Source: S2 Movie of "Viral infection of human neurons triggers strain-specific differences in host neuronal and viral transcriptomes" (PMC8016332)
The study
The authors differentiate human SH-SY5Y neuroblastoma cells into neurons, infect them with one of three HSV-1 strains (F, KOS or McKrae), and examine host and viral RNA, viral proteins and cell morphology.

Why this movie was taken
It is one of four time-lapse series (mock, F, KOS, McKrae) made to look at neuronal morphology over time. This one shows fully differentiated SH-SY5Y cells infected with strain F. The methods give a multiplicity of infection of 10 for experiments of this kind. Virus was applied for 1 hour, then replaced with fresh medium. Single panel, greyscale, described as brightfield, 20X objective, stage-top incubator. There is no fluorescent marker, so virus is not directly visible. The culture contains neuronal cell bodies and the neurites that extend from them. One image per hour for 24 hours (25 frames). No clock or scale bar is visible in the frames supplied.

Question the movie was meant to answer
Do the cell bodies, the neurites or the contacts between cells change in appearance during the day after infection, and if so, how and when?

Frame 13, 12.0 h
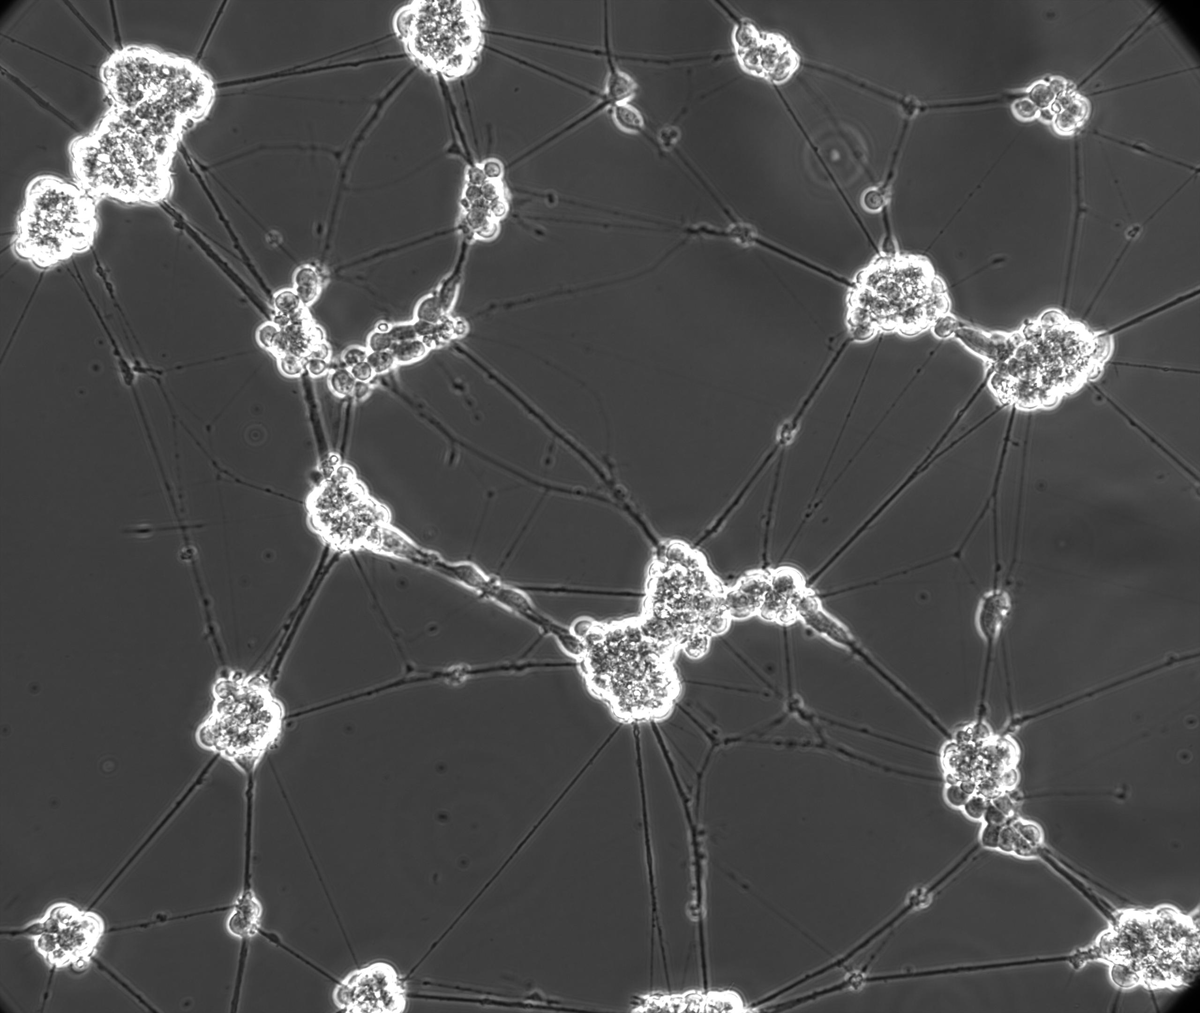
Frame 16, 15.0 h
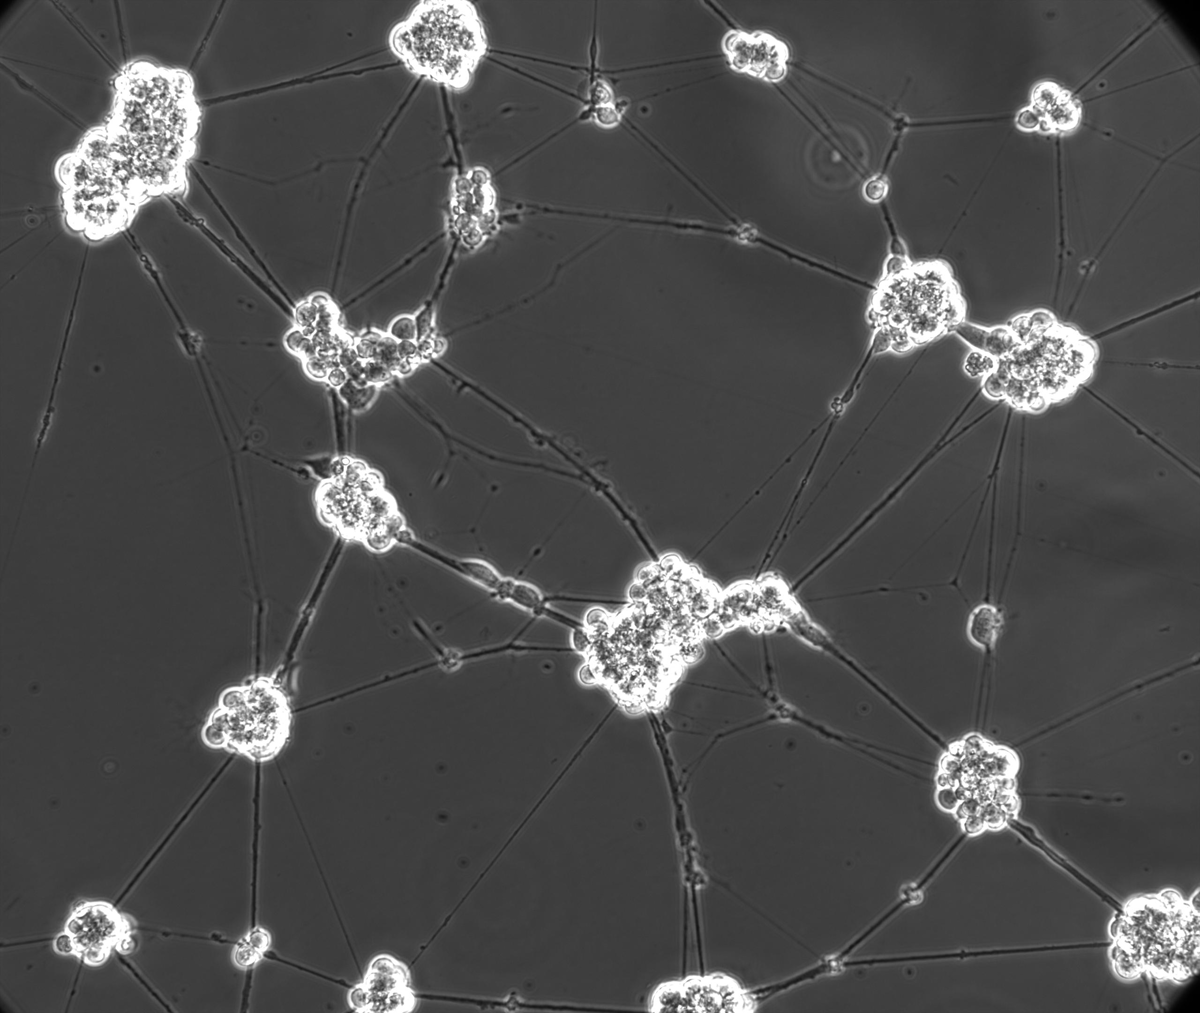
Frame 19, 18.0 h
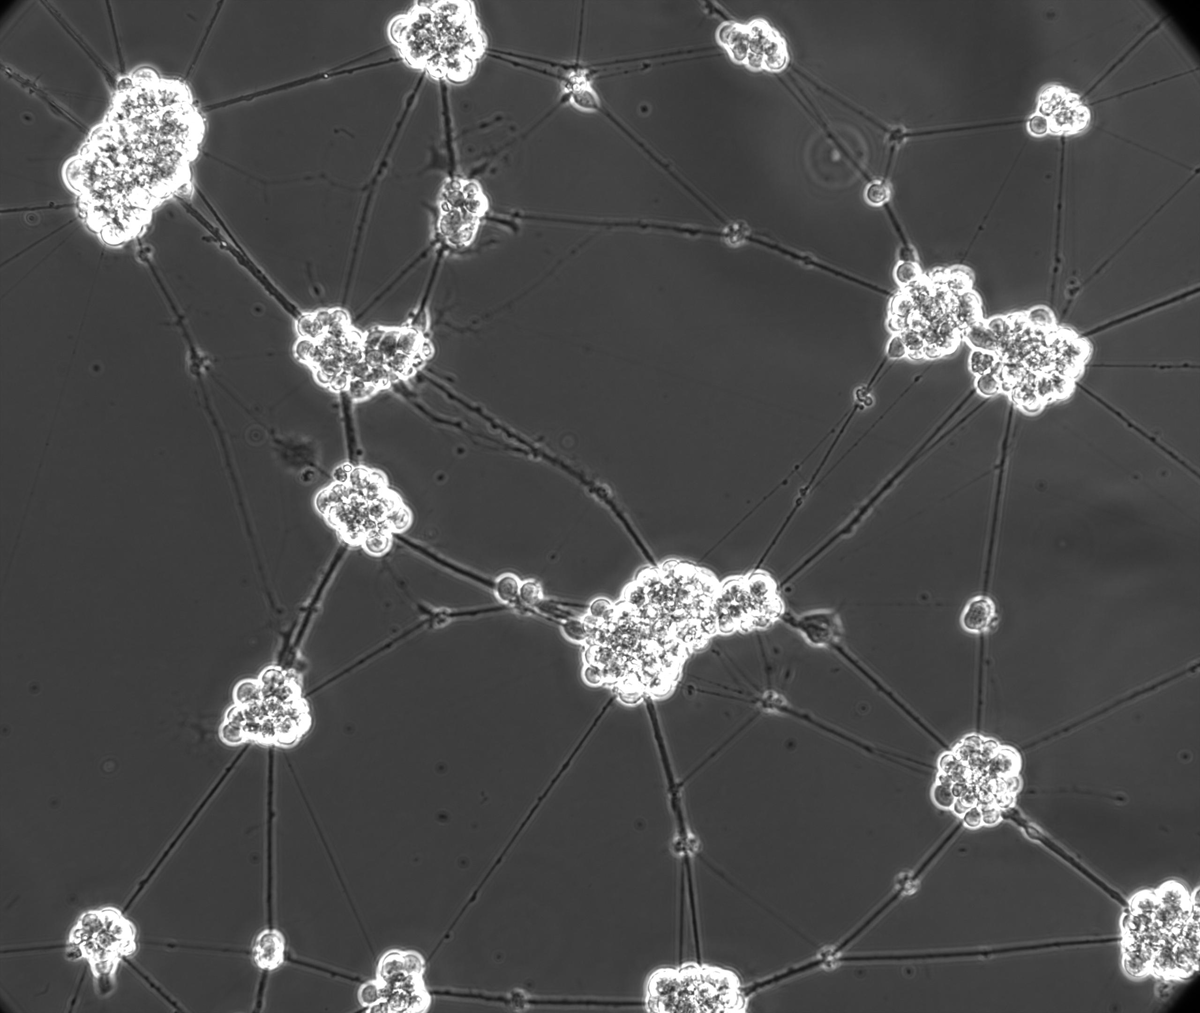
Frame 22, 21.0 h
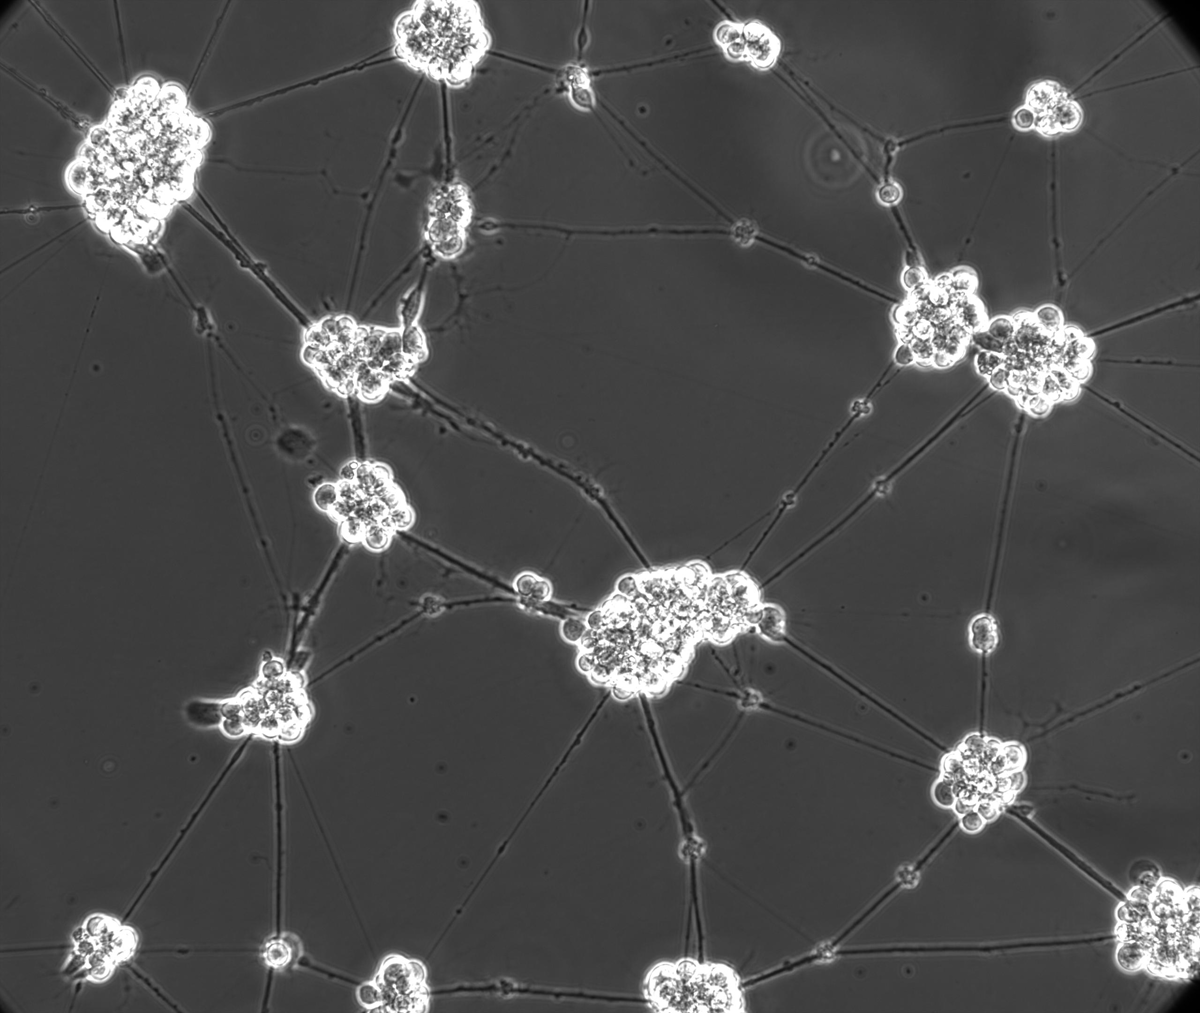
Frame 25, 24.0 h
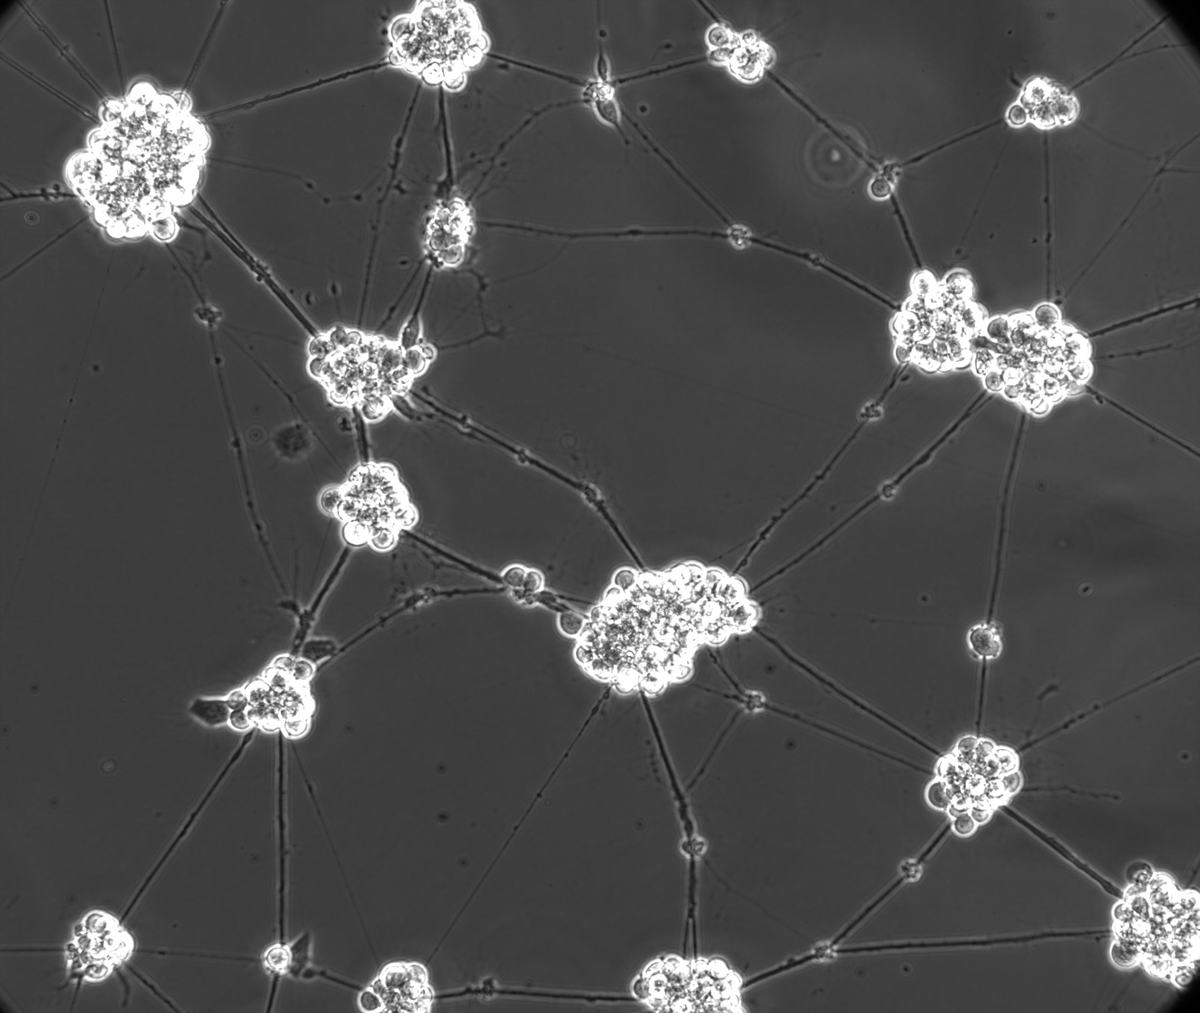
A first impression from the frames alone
Dark, flat cells emerge and change outline against the network-wide rounding. From about 19-20 h dark wedges and flattened profiles appear at the edges of rounded clusters and keep changing outline. Possible explanations, all inference: substrate-adherent S-type-like cells known from SH-SY5Y cultures being exposed as neurons withdraw; uninfected or late-infected survivors; or virus-driven protrusions, since alphaherpesvirus US3 kinases can induce cell projections in other systems. Flattened dying cells could look similar.

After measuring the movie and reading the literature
A few cells flatten again after herpes-induced rounding
About half a day after herpes virus was added, when nearly all the nerve-like cells had balled up into clusters, a few flat cells with changing outlines came out at the cluster edges in all three infected movies; which cells they are, and whether virus drives this, is not known.

What cannot be tested comes first: these movies carry no marker for virus, cell type or death, so who the flat cells are and why they appear stays open.

After HSV-1 strain F is added, the network pulls into bright rounded clusters; the bright share of the field nearly doubles by 12 h and then stays level. Against that, six flat dark profiles appear at five sites. At the lower-left cluster fine branches fan out, then a flat cell body follows and changes outline hourly. Wedges appear under the upper-left mass and at the bottom-left cluster. The start is earlier than the reader said: one cell begins to leave its cluster at 12 h and is separate by 16 h.

Late flat cells occur in three of three infected movies, one field each. In KOS, one small group of about four round cells becomes three round and one flat between frames 14 and 16; this is the only clean round-to-flat event. In McKrae, one cell carries a long branched process from frame 12. Mock cultures never round, so they are no test, but their ordinary cells are flat and dark in the same way. The form itself is not viral.

Of four cells followed to the end, two look dead: the first F cell loses halo and contrast (local SD 26 to 6-9) and the KOS cell balloons. Two are still flat.

Some evidence runs the other way. Flat cells are already present at frames 9-10 beside some clusters, and several round up later. Cells may therefore round and flatten out of step, or some may never have rounded. The bright area shows no fall to match re-spreading, and two automatic counts failed their own check.

I put re-spreading of rounded cells at about 55%, and flat cells that never rounded, including S-type cells, at about 30%. The paper's S2 Fig shows all cell bodies antigen-positive at 14 h at its highest dose, so infection is plausible, not shown. US3 is untested.

The paper describes rounding, clustering and fasciculation; the flat cells are visible but unlabelled in Fig 5A and S4 Fig. The nearest outside work I opened, PMC5215335, shows HSV-1 pUL7-pUL51 at focal adhesions delaying rounding, not flattening afterwards. What is left as new is a small, repeatable late flattening whose cause is unknown.

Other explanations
(1) Flat cells that never rounded, including S-type-like (substrate-adherent) cells, exposed or emigrating from clusters: about 30%. For: SH-SY5Y contain flat S-type cells (abstracts only); flat cells are present at frames 9-10 in places. Against: the left flank of the lower-left F cluster shows round cells and bare substrate at frames 11-15; emerging cells are soma-sized, some with neurite-like branches; the one KOS exchange. No marker. (2) Uninfected or late-infected survivors regaining mock-like form: a separate question of infection state, about 30% for at least some cells. For: no viral marker in the movies. Against: all cell bodies antigen-positive at 14 h at the highest dose of purified virus, though the movies' preparation may differ. (3) Virus-driven projections (US3 type) as the specific cause: about 10%. For: related kinases alter actin in other systems. Against: whole cells move; mock cells make similar processes. No test here. (4) Passive flattening of dying cells as the cause of emergence: about 10%; outlines change for several hours first. As the end state it is likely in 2 of 4 cells followed. (5) Focus or drift artefact: under 3%; neighbours stay sharp. (6) Cells pulled out along neurites by tension: about 10%; one McKrae cell moves along a neurite bundle, while the lower-left F cell and the x290,y450 cell lie largely off thick bundles. Identity and cause are separate questions, so the figures overlap.

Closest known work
Nearest opened: PMC8016332 (source; passages and figures): same movies, reports the rounding. What is left as new is the late flat cells and their movement, in one field per strain. PMC5215335 (opened, passages): HSV-1 pUL7-pUL51 at focal adhesions, and mutants lacking it round faster; same theme of attachment of infected cells, but slowing of rounding in non-neuronal cells, not flattening after it. PMC10317221 (opened, passages): HSV-1 rounding in fibroblasts can be uncoupled from virus production; no re-flattening in the passages. PMC5086611 (opened, passages): equine herpesvirus US3, citing pseudorabies virus projections; no rounded neurons re-spreading. Abstract only: PMC13431605 (HSV-1 US3 and F-actin), PMC12289780 and PMC3776921 (S- and N-type SH-SY5Y, no infection). Seven searches of open titles and abstracts found no report of re-spreading; weak negative evidence.

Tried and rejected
First dark-region script returned no output. A strict threshold found 0-1 regions in the infected movies even where flat cells are plain to see. A looser one picked background shading and neurite mesh, gave its highest counts in mock (22-42 regions) and missed most visible flat cells. Both failed their positive control, so no frequency, time course or strain ranking is claimed. The bright-area curve does not show a fall that could be tied to re-spreading (F 0.101-0.105 after frame 10; KOS 0.084-0.090; McKrae 0.050-0.055). The reader's onset of 18-19 h was rejected as too late. 'Leftover flat cells from the start' was checked by going back at one site: rejected for the left flank of the lower-left F cluster at frames 11-15, but a flat cell was present at its top-left at frames 9-10, so it is not excluded in general.

